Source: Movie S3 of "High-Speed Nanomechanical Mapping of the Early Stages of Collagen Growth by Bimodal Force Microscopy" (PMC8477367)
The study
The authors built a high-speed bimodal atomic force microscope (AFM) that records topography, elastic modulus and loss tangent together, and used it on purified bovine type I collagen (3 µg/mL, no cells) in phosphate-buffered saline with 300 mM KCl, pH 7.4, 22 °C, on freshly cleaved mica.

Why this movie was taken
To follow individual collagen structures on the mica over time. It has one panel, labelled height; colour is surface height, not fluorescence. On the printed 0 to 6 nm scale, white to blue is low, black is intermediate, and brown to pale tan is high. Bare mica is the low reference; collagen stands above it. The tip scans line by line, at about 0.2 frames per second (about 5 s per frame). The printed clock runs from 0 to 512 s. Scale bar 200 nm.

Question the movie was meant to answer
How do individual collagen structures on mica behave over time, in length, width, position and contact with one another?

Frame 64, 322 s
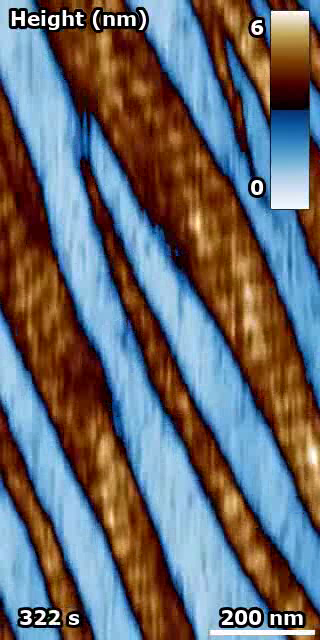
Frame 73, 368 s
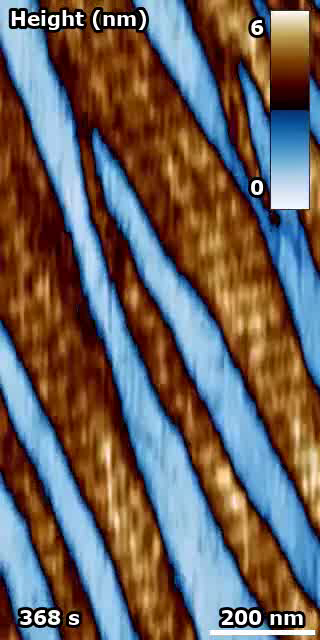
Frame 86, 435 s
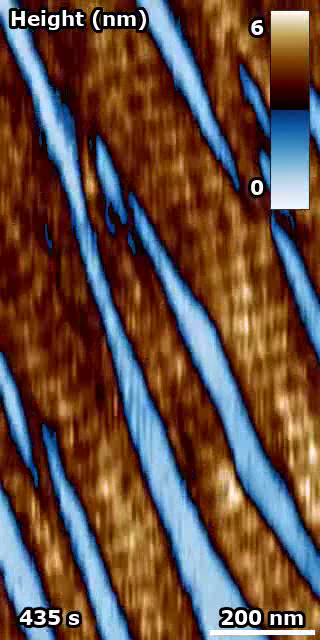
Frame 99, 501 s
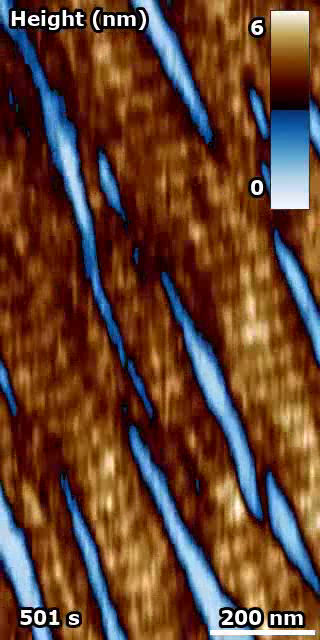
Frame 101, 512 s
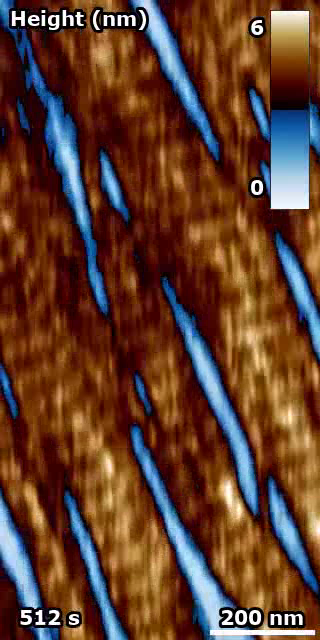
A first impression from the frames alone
Short closed pockets seem to stop shrinking while longer open gaps keep closing. Seen: the small upper-right pocket, roughly 80-90 nm long by the printed bar, looks almost unchanged from 435 to 512 s while longer gaps narrow or seal. The upper middle-long pocket shrinks to roughly 130 nm by 496 s and then barely changes. Established knowledge: a type I molecule is about 300 nm long and stiff. Inference: a pocket shorter than a molecule cannot accept one lying flat on mica, so the layer may approach a geometric jamming limit for rods. A counterexample exists: a channel about 130 nm long filled by 506 s, though its filling molecules could have overlapped existing collagen. The observation time is short.

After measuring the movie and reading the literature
Short gaps in collagen mostly keep shrinking
When a collagen layer covers mica, four of seven small bare patches followed kept shrinking or filled, and their slower average closure disappears or becomes uncertain once they are compared with longer gaps nearby.

The claim was that short closed pockets of bare mica stop shrinking while longer gaps close, because a pocket shorter than a 300 nm collagen molecule cannot take another. The decisive test went against it. When short pockets are compared with longer gaps of similar width, nearby and at a similar time, edges close at the same average speed at one threshold (difference 0.0 nm/min, CI -3.7 to 3.9, 40 sites). At the other the result is unresolved (+2.4, CI -4.8 to 8.8, 23 sites).

Movie S3 is a rotated crop of Movie S1 (correlation 0.92-0.97), so S1 is not a repeat, but it shows the upper-right pocket clear of the colour bar. It also shows that the bar printed on S3 understates lengths by about 25%.

Of seven short pockets followed, four shrank or filled, two did not shrink and one was unclear. The upper-right pocket lost about 41% of its area from frame 86 to 101, then levelled, with an error too large to prove a stop. The upper-middle pocket went from 9020 to 5443 nm2 over frames 93-101. Pocket A, about 150 nm long, really did hold for about 70 s.

Before position was matched, short pockets looked slower: 3.1 against 8.8 nm/min for 8 and 6 tracked pockets at threshold 2.6 (p=0.008), though not significantly at 3.0. Matching width alone kept the difference (4.7, CI 1.1 to 8.4; and 6.2, CI -0.2 to 10.0). The best reading is therefore that pockets are left over where growth is locally slow. What makes those places slow was not tested.

A molecule-length limit is unlikely: there is no step at 300 nm, and at threshold 3.0 gaps of 300-600 nm are almost as slow as shorter ones. Slowing by enclosure remains possible but small or absent in these data. A 33 nm tip reads slits under about 18-21 nm as covered, so sealed ends and pocket lengths are themselves uncertain.

The source paper shows late gaps in Figure 1 and Supplementary Figure 1 but does not analyse them. The nearest opened work applies random sequential adsorption to rod-like molecules on silica. Nothing new is established here beyond the absence of a molecule-length cutoff in one recording.

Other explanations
(1) Gradual slowing by enclosure (few rows start on a short edge, and rows spreading from elsewhere cannot enter): 0.15. FOR: unmatched length trend; the paper's 10:1 axial to lateral growth. AGAINST: position-matched and same-site tests at 2.6. Rows of molecules are not resolved, so the mechanism is untested.
(2) Rod jamming with a cutoff near 300 nm: 0.07. FOR: pockets A and C did not shrink. AGAINST: 4 of 7 pockets lost area or filled while under 300 nm; no step at 300 nm; 300-600 nm gaps at 3.0 are about as slow as shorter ones. No simulation or shorter-fragment test exists here.
(3) Imaging limits as main cause: 0.13. FOR: the reported 33 nm tip dips only 1.2-1.6 nm into 18-21 nm slits (geometry), so sealed ends may be narrow slits and true lengths longer; raw pixel 5.9 nm; S3 frames alternate by 1-2 px; the upper-right pocket touches the S3 colour bar. AGAINST: dilation should speed apparent closure, not stall it.
(4) Supply running down: 0.05. AGAINST: coverage still rose, 0.65 to 0.74 over the last three samples.

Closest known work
Nearest opened: PMC8477367 (source): same recording; lateral growth saturating on merging, but no gap closure against length. PMC11803736 (opened at passages): rod-like polyarginine (aspect ratio 36) adsorbs side-on on silica, modelled by random sequential adsorption with a blocking function; same room-limiting idea, but no growing ribbons or imaged pockets. PMC2887488 (opened at passages): collagen fibrils in solution grow at tips and laterally; no confined gaps. PMC11476711 (opened by keyword, no matching passage): oriented amyloid fibrils on mica. PMC6423022 and PMC8124256 (listing only): random sequential adsorption of proteins. Left as new: nothing established; only a measurement showing no molecule-length cutoff in this one recording.

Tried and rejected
My first version favoured slowing by enclosure (0.5) and noted that the position-matched test had failed with a script error. Run now, it went against that account at threshold 2.6 and was inconclusive at 3.0, so I lowered it to 0.15. Other dead ends: S3's printed bar gave a false match to S1 until a free scale search; one script printed nothing; rates including shallow specks depended on threshold. Not possible here: independent recordings, tens of minutes of imaging, rod simulations with these gaps, shorter collagen fragments. Nine title/abstract searches reached only open PMC papers.

